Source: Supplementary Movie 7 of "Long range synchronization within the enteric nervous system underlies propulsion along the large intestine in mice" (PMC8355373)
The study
The authors film isolated whole colon from C57BL/6J mice in an organ bath (Krebs solution, about 35 °C) while recording electrical activity from the smooth muscle at two sites, to infer how enteric neurons are active along the colon.

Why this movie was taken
It belongs to experiments in which the colon was not uniformly distended along its length. No drug is mentioned for this movie; how the colon was distended is not certain. Top left: video of the colon, oral end left, anal end right. Below: voltage traces from two extracellular suction electrodes 30 mm apart, orange for Electrode 1 (proximal colon) and blue for Electrode 2 (distal colon). Right: spatio-temporal map of colon diameter, oral left, anal right, with time on the vertical axis; by the paper's convention white is narrow (contracted) and black is wide (dilated). Time bars 5 s; no voltage or length scale is given.

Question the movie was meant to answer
What electrical activity occurs at the two sites, how do the two traces relate in time, and what does the colon wall do meanwhile?

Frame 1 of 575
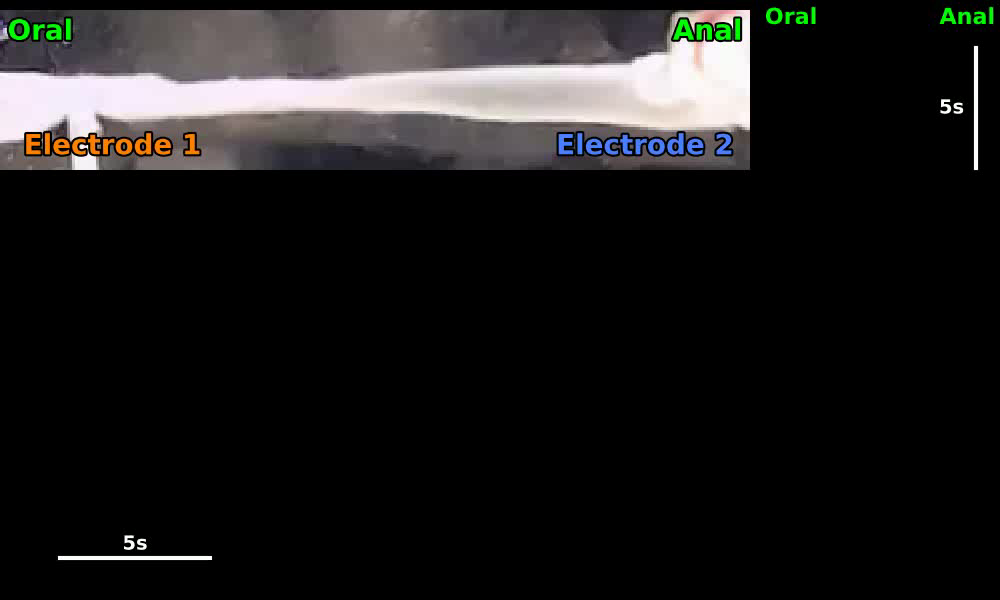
The isolated mouse colon is a muscular tube that carries its own nervous system. Myenteric neurons between the circular and longitudinal muscle layers sense wall stretch and drive excitatory motor neurons (mainly acetylcholine and tachykinins) and inhibitory ones (nitric oxide and purines). Interstitial cells of Cajal and PDGFRα+ cells, electrically coupled to the muscle, help pass these signals on, and the former also supply pacemaker activity. In other work on mouse colon, most myenteric neurons fire at about 2 Hz during a colonic motor complex and drive the muscle at the same rate (PMC7418536), through cholinergic oscillations of the muscle membrane (PMC3796268). Pacemaker slow waves in rodent proximal colon are much slower, about 15 per minute (PMC7806270).

The two suction electrodes, 30 mm apart, record that muscle output, so neuronal firing is inferred rather than seen. Matching rhythms at both sites would suggest a shared neural drive; unequal distension tests whether that drive extends beyond the more stretched segment.

At this moment the colon is not uniform: beyond Electrode 1 its proximal and middle parts are narrow and opaque, while the anal part widens to about 1.7 times their calibre and turns translucent, probably because it is stretched thin over fluid. No ring-like constriction is evident. One frame cannot separate muscle tone from lack of filling in the narrow part, and with the traces and diameter map still empty, the electrical state is unknown.

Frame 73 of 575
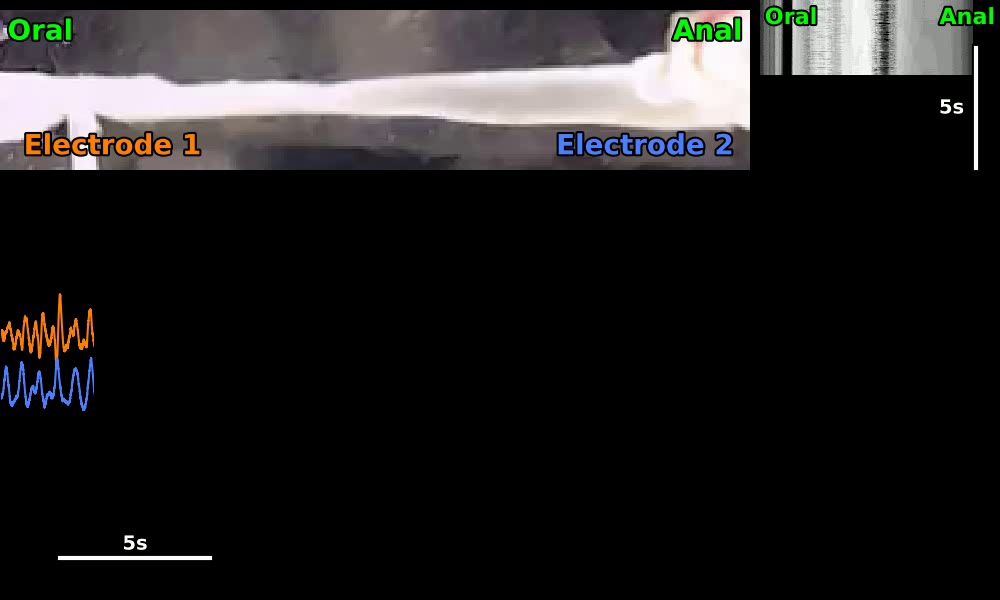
Smooth muscle at both sites is being excited rhythmically, and the two rhythms are closely matched. Over about 3 s, the distal trace gives six main peaks roughly 0.55 s apart, close to 1.8 Hz. The proximal trace has a corresponding main peak for each one, with smaller deflections between. Proximal peaks follow distal ones by about 0.1 s at first, then coincide, so the coupling is tight but not fixed in phase.

This fits the ~2 Hz neurogenic rhythm known from mouse colon and is several times faster than rodent colonic pacemaker slow waves (10–22 per minute, PMC7806270), so enteric circuits probably drive motor neurons at both sites together. Independent oscillators with similar frequencies remain possible over so few cycles.

The wall does not contract in response: its calibre stays constant to within about 3%. The middle of the colon does drift sideways between its held ends, by up to about a tenth of its width, but both edges move together, so this is bowing rather than narrowing. Excitation is probably too weak, or too opposed by inhibitory input, to produce a visible contraction. The fixed dark bands in the diameter map are detection errors, one at the electrode and one where the wall turns translucent, rather than wide gut.

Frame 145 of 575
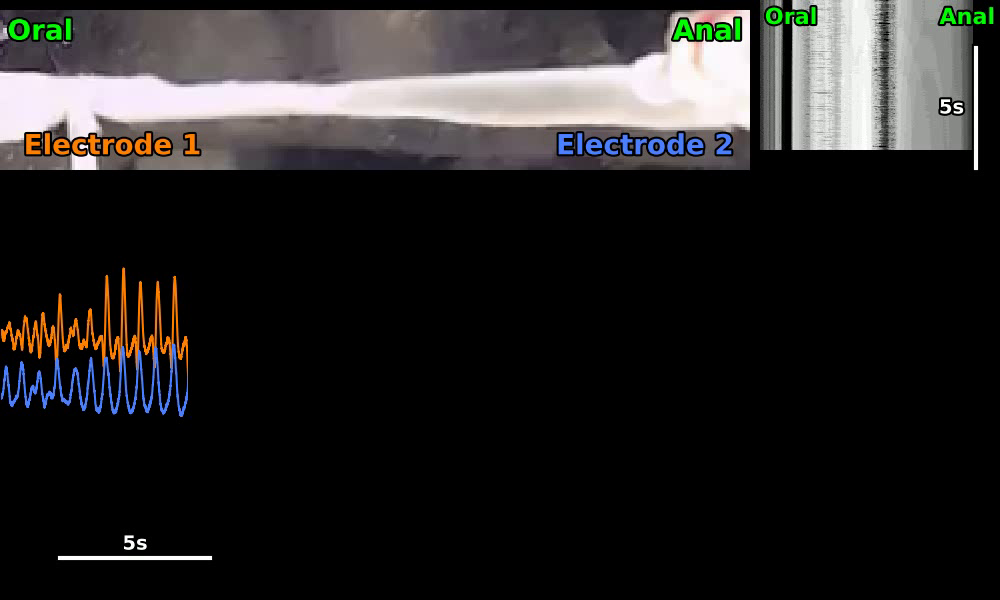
The rhythmic excitation has strengthened and become more orderly at both sites without speeding up. The proximal muscle switches within about a cycle from small, irregular deflections to five tall, sharp peaks, and the distal peaks also grow. Spacing stays near 0.55 s (about 1.8 Hz). Each proximal peak now falls within a few hundredths of a second of its distal partner, so the earlier variable lag has tightened to near synchrony.

A stable rate with larger responses suggests that more motor neurons are joining each burst, or that the muscle is more excitable. The sharp proximal peaks are probably muscle action potentials riding on excitatory junction potentials. Near-simultaneous growth 30 mm apart favours a shared enteric drive over independent oscillators or a change in one electrode's seal.

The wall still shows no constriction. The faint oblique shading in the anal half of the diameter map comes from the colon finishing its sideways drift: both edges shift together and calibre holds within about 3%. The stronger electrical activity has therefore not produced a visible contraction.

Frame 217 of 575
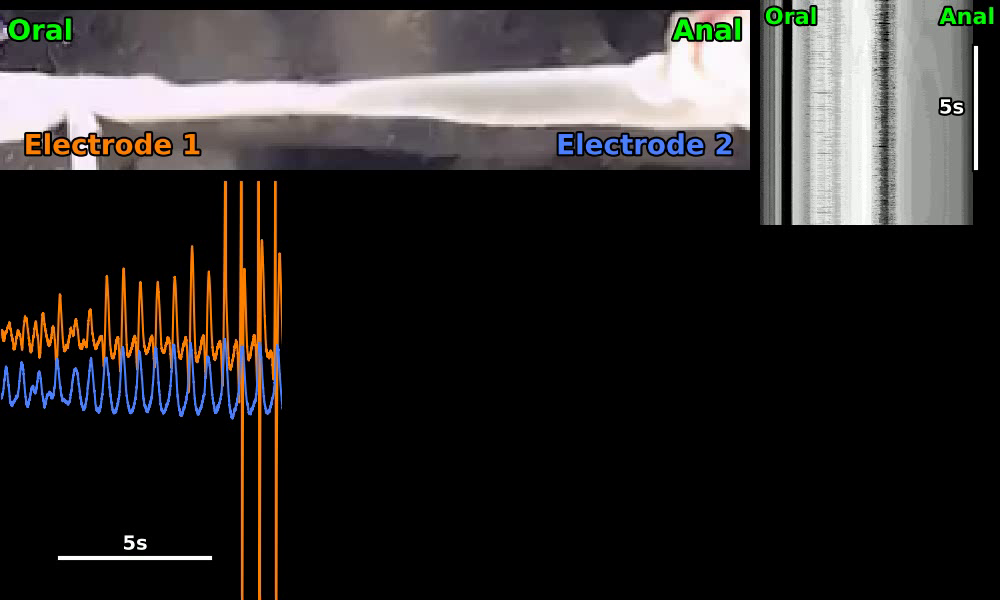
The proximal muscle has probably crossed its firing threshold, while the distal muscle keeps the same rhythm without an obvious change. After two more graded peaks, the proximal trace jumps within one cycle to four deflections that run off the plot. The last three swing steeply both ways and are each followed by a smaller second peak. This abrupt step suggests all-or-none action potentials triggered by excitatory junction potentials, so the earlier, smaller proximal peaks were more likely junction potentials than the action potentials I proposed.

The large spikes keep the 0.55 s spacing and arrive nearly together with distal peaks of steady height. One weaker cycle just beforehand is smaller at both sites, which further supports a shared enteric drive, with local muscle excitability probably deciding whether it spikes.

The diameter map still shows no travelling constriction, so the spiking has not visibly become propulsion. Local movement at the electrode could still contribute to these large swings.

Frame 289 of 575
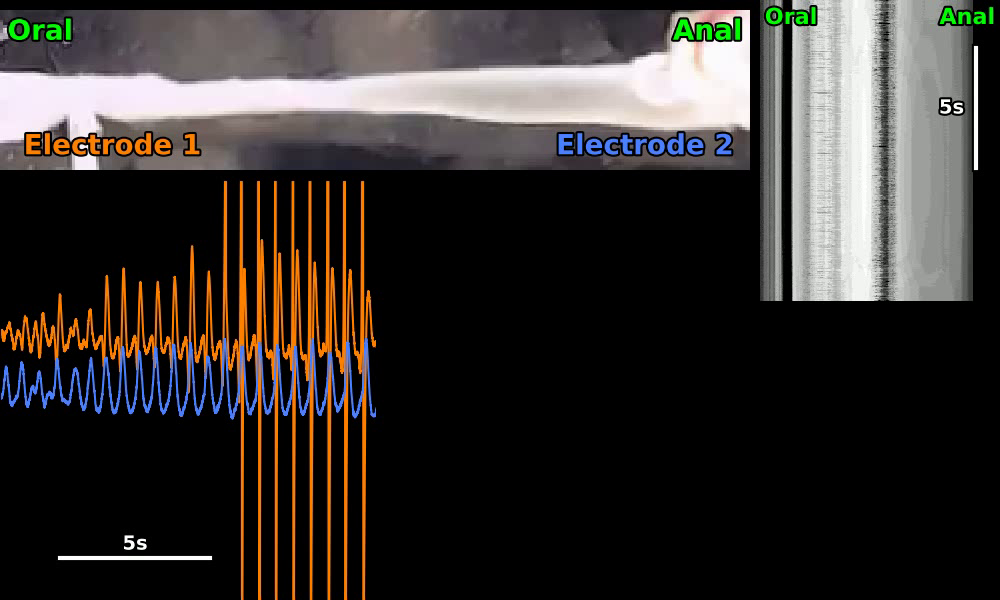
The proximal muscle has settled into firing about once per cycle: five more off-scale spikes follow in about 3 s with none missed, roughly 0.55–0.6 s apart. Each burst of enteric drive now seems to bring this muscle to threshold reliably, probably opening L-type calcium channels on top of an excitatory junction potential. The smaller second proximal peak gradually shrinks. It could be the slower junction potential showing after the spike, or an after-effect of the spike itself.

The distal muscle keeps the same rhythm at steady height, without comparable spikes. Its peaks now trail the proximal spikes by about 0.1 s, yet the second proximal peak falls 0.05–0.1 s after the distal one. If that second peak is the junction potential, the slow excitation at the two sites is as closely timed as before, and only the fast spike comes early. Shared timing with different local excitability remains the best reading.

From about 10 s the middle and anal parts of the colon bow sideways over about 2 s, again by about a tenth of their width, with both edges moving together and calibre constant within about 3%. This could be longitudinal muscle pulling on a tube held near both ends, or passive movement in the bath. Sustained proximal spiking has still produced no constriction or visible propulsion.

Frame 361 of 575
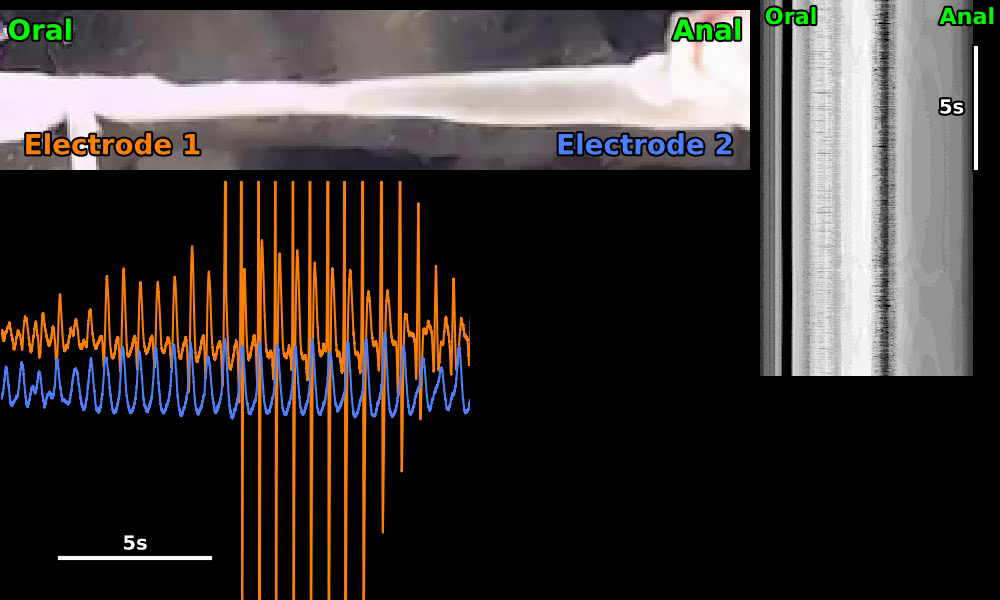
The burst of excitation is waning at both sites while the rhythm persists. The proximal muscle still fires once per cycle, but its spikes shrink over about five cycles from off-scale to roughly the size seen before spiking began, and spacing lengthens slightly to about 0.6 s. This graded decline weakens my simple all-or-none reading: spike size probably also reflects how many muscle cells near the electrode fire together. The wall beside the electrode does not visibly jerk in time with the large spikes, which makes movement a less likely source of them, though motion too small for the video remains possible.

The distal muscle weakens in parallel, its peaks falling over four cycles to about half their height before the latest one largely recovers. Loss at both sites suggests that the shared enteric drive is recruiting fewer motor neurons, or that inhibitory input is increasing. Distal peaks now trail proximal spikes by 0.1–0.2 s, so the pairing remains one-to-one as this lag widens, while the slower second proximal peak still falls just after the distal peak.

The colon drifts back from its sideways bow with its calibre unchanged and no travelling constriction, so the burst is fading without visible propulsion.

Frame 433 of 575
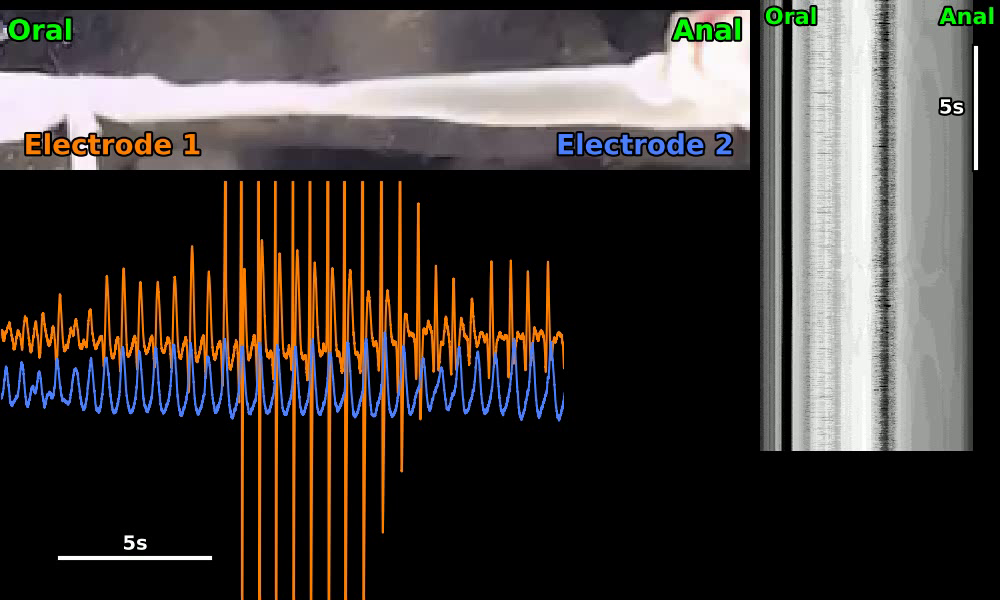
The fade has reversed: rhythmic excitation has recovered fully in the distal muscle but only partly in the proximal muscle. After one weak cycle, the proximal muscle returns to four sharp spikes of similar size, close to their pre-burst height and well below the off-scale burst. The distal peaks, which began to regrow about a second earlier, are back at about their burst height. My reading of a shared drive that was dying away therefore looks wrong; it probably dipped and recovered, while local excitability or muscle synchrony near the proximal electrode returned later and stayed lower. Altered electrode contact could also limit those spikes.

The rhythm holds at about 0.6 s per cycle (1.6–1.7 Hz), with one distal peak for each proximal spike and a steadier lag of about 0.15 s. That lag need not mean conduction from oral to anal, since the broader distal wave may simply peak later than a sharp spike.

The wall keeps its calibre and hardly moves, with no travelling constriction, so the renewed excitation still drives no visible propulsion.

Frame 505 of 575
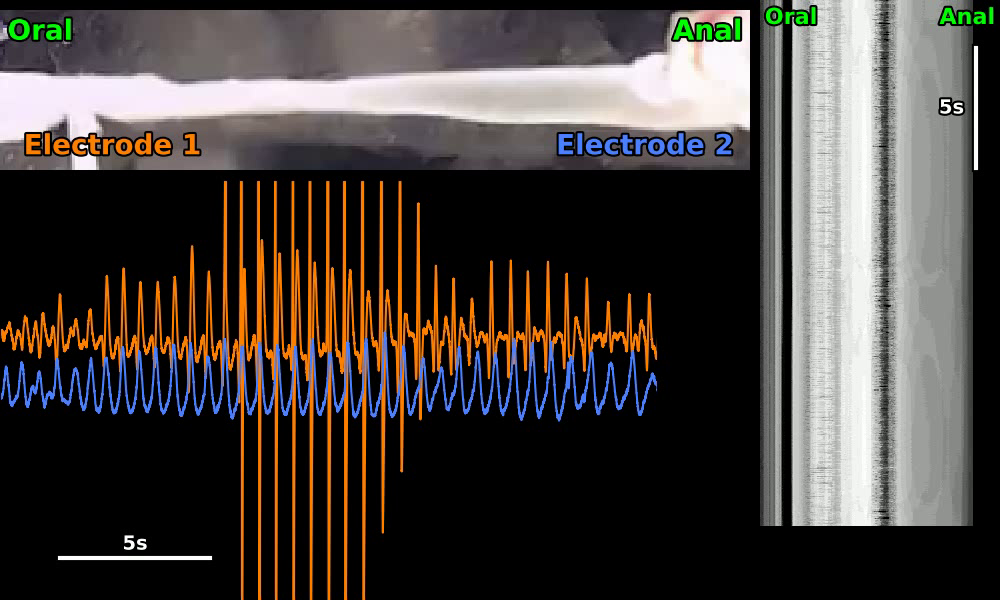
The rhythmic drive is weakening again and slowing at both sites, so the recovery I described lasted only a few cycles. The proximal muscle still fires once per cycle, but over about 3 s its spikes shrink to roughly half their recovered height, and small deflections reappear between them. The distal peaks become lower and uneven, and the latest is clearly the weakest.

Cycle length stretches to about 0.65–0.7 s (near 1.5 Hz), against 0.55 s during the burst. The two muscles slow together and stay paired one-to-one, with the distal peak still about 0.1–0.15 s behind. Independent oscillators would be unlikely to slow in step, so this supports a common or strongly coupled neural rhythm. Enteric circuits are probably bursting less often and recruiting fewer motor neurons, although declining muscle excitability could add to the smaller responses.

The wall holds its calibre, with no travelling constriction. From about 20 s the colon begins to bow sideways again, some 10 s after the previous time. Proximal spiking was off-scale then and is weak now, so this slow movement does not follow spike size.

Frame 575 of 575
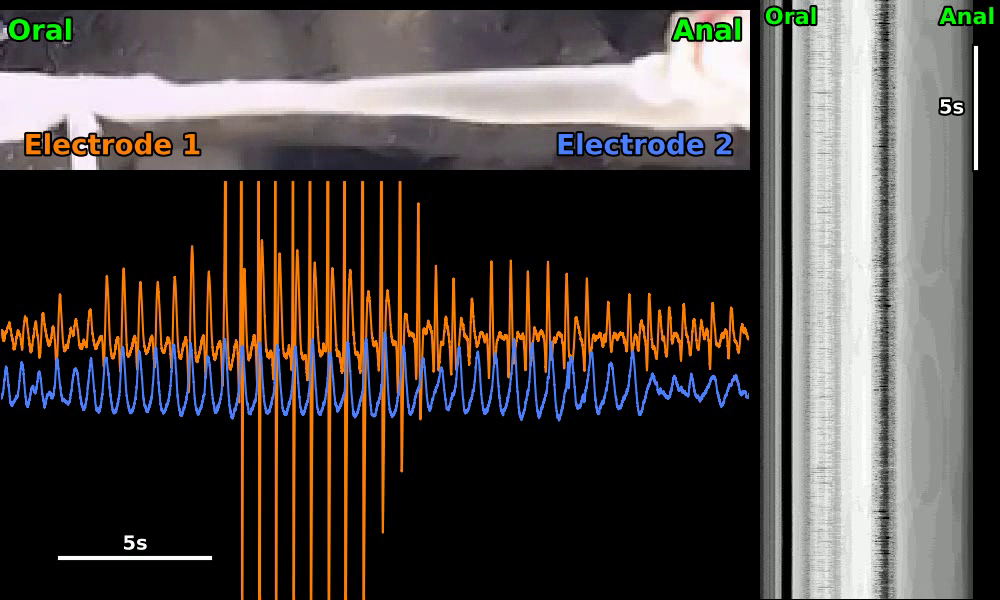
The shared rhythm is breaking up as the episode ends. The proximal muscle drops from one clear spike per cycle to small, uneven deflections 0.2–0.6 s apart, roughly eight in 3 s. The distal muscle gives only about four low, broad waves, spaced 0.5–0.75 s and about a third of their recovered height. One-to-one pairing is lost, although the last larger proximal peaks still fall near distal ones.

The slowing I described therefore continues only loosely at the distal site. Probably fewer motor neurons now fire together, so synchronous junction potentials give way to scattered local input and residual muscle activity, resembling the irregular proximal start. Coordination over 30 mm thus seems to come and go with the state of the enteric network.

The colon reaches the limit of its second sideways bow and drifts back, again without changing calibre. Across about 24 s, paired rhythmic excitation grew, peaked and faded without a visible propagating contraction, so this shared rhythm alone was not enough for propulsion here.

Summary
Enteric motor neurons probably excite colonic smooth muscle here, and the electrodes record that muscle's response, from which neural firing is inferred. Over about 24 s, a rhythm shared by both sites grew, peaked, partly recovered and broke up.

At 0–3 s, small matched waves ran near 1.8 Hz, irregular in the proximal muscle. From 3.4 s the proximal peaks became tall and sharp, and the distal peaks grew too. From about 7.3 to 13 s the proximal muscle produced eleven off-scale spikes, one per cycle, while the distal muscle kept a steady wave. Both then weakened, the distal muscle reaching its low at about 14.3 s and the proximal at 15.3 s. The distal muscle recovered fully and the proximal partly, before cycles lengthened toward 0.65–0.7 s. After about 21 s the distal waves collapsed and the pairing loosened.

A shared enteric drive, filtered by local muscle excitability, probably explains this. The proximal and middle colon stayed narrow and opaque (contracted, by the authors' description) and the anal part wide and translucent. Calibre held within about 3%, with no travelling constriction. The colon only bowed sideways and back between its held ends, about every 10 s.

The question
Both sites show rhythmic excitation at about 1.5–1.8 Hz. Thirty-seven main peaks pair one-to-one over the first 21 s across 30 mm, with offsets within about 0.2 s (frames 145, 289 and 433). Amplitudes rise together early, but the off-scale spiking is proximal only. By frame 575 the pairing is loose. The faint shading in the anal half of the diameter map comes from the sideways bowing, and the dark central band is an edge-detection error, so neither shows a change in calibre.

The movie answers the timing and wall questions clearly at this resolution. In the same paper's Supplementary Movie 3, a propagating contraction narrows the wall by nearly half, so an event of that kind would have been seen. The mechanism is answered only partly. The rate is several times faster than rodent colonic slow waves (10–22 per minute, PMC7806270) and matches the 2 Hz neural rhythm of mouse colon (PMC7418536), but there is no blocker, how the distal part was filled is not stated, and isometric or very weak contractions could be missed.

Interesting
1. The apparent change of lead may not be real. Distal peaks precede proximal ones by about 0.1 s at first, then coincide, then trail the proximal spikes by 0.1–0.2 s. During the burst, however, a slower second proximal peak follows each spike and still falls about 0.05–0.15 s after the distal peak. If that is the junction potential, the slow drive never reversed and only the fast spike came early. Confidence is moderate, because the second peak could be an after-effect of the spike. Intracellular recording at both sites with nifedipine, comparing junction-potential onsets, would test it.

2. The proximal spikes jump in size within one cycle while the distal waves and cycle length barely change. Local muscle may have crossed threshold or synchronised under steady drive. Confidence is moderate: the wall beside the electrode shows no movement locked to the spikes, but contact changes or finer movement could contribute. Nifedipine, then tetrodotoxin or hexamethonium, would separate muscle spikes from neural drive.

3. Strong paired excitation produced no visible propulsion. In Supplementary Movie 3, similar paired waves came first, and large distal spikes appeared only as the contraction approached the distal site; here the distal muscle never spiked. Ongoing inhibition, which nitric oxide provides in mouse proximal colon (PMC6416298), or too little filling of the proximal part could hold the distal muscle below threshold. I am confident of the observation but unsure of the cause. Force recording with nitric oxide synthase and P2Y1 blockade, and controlled proximal distension, would test it.

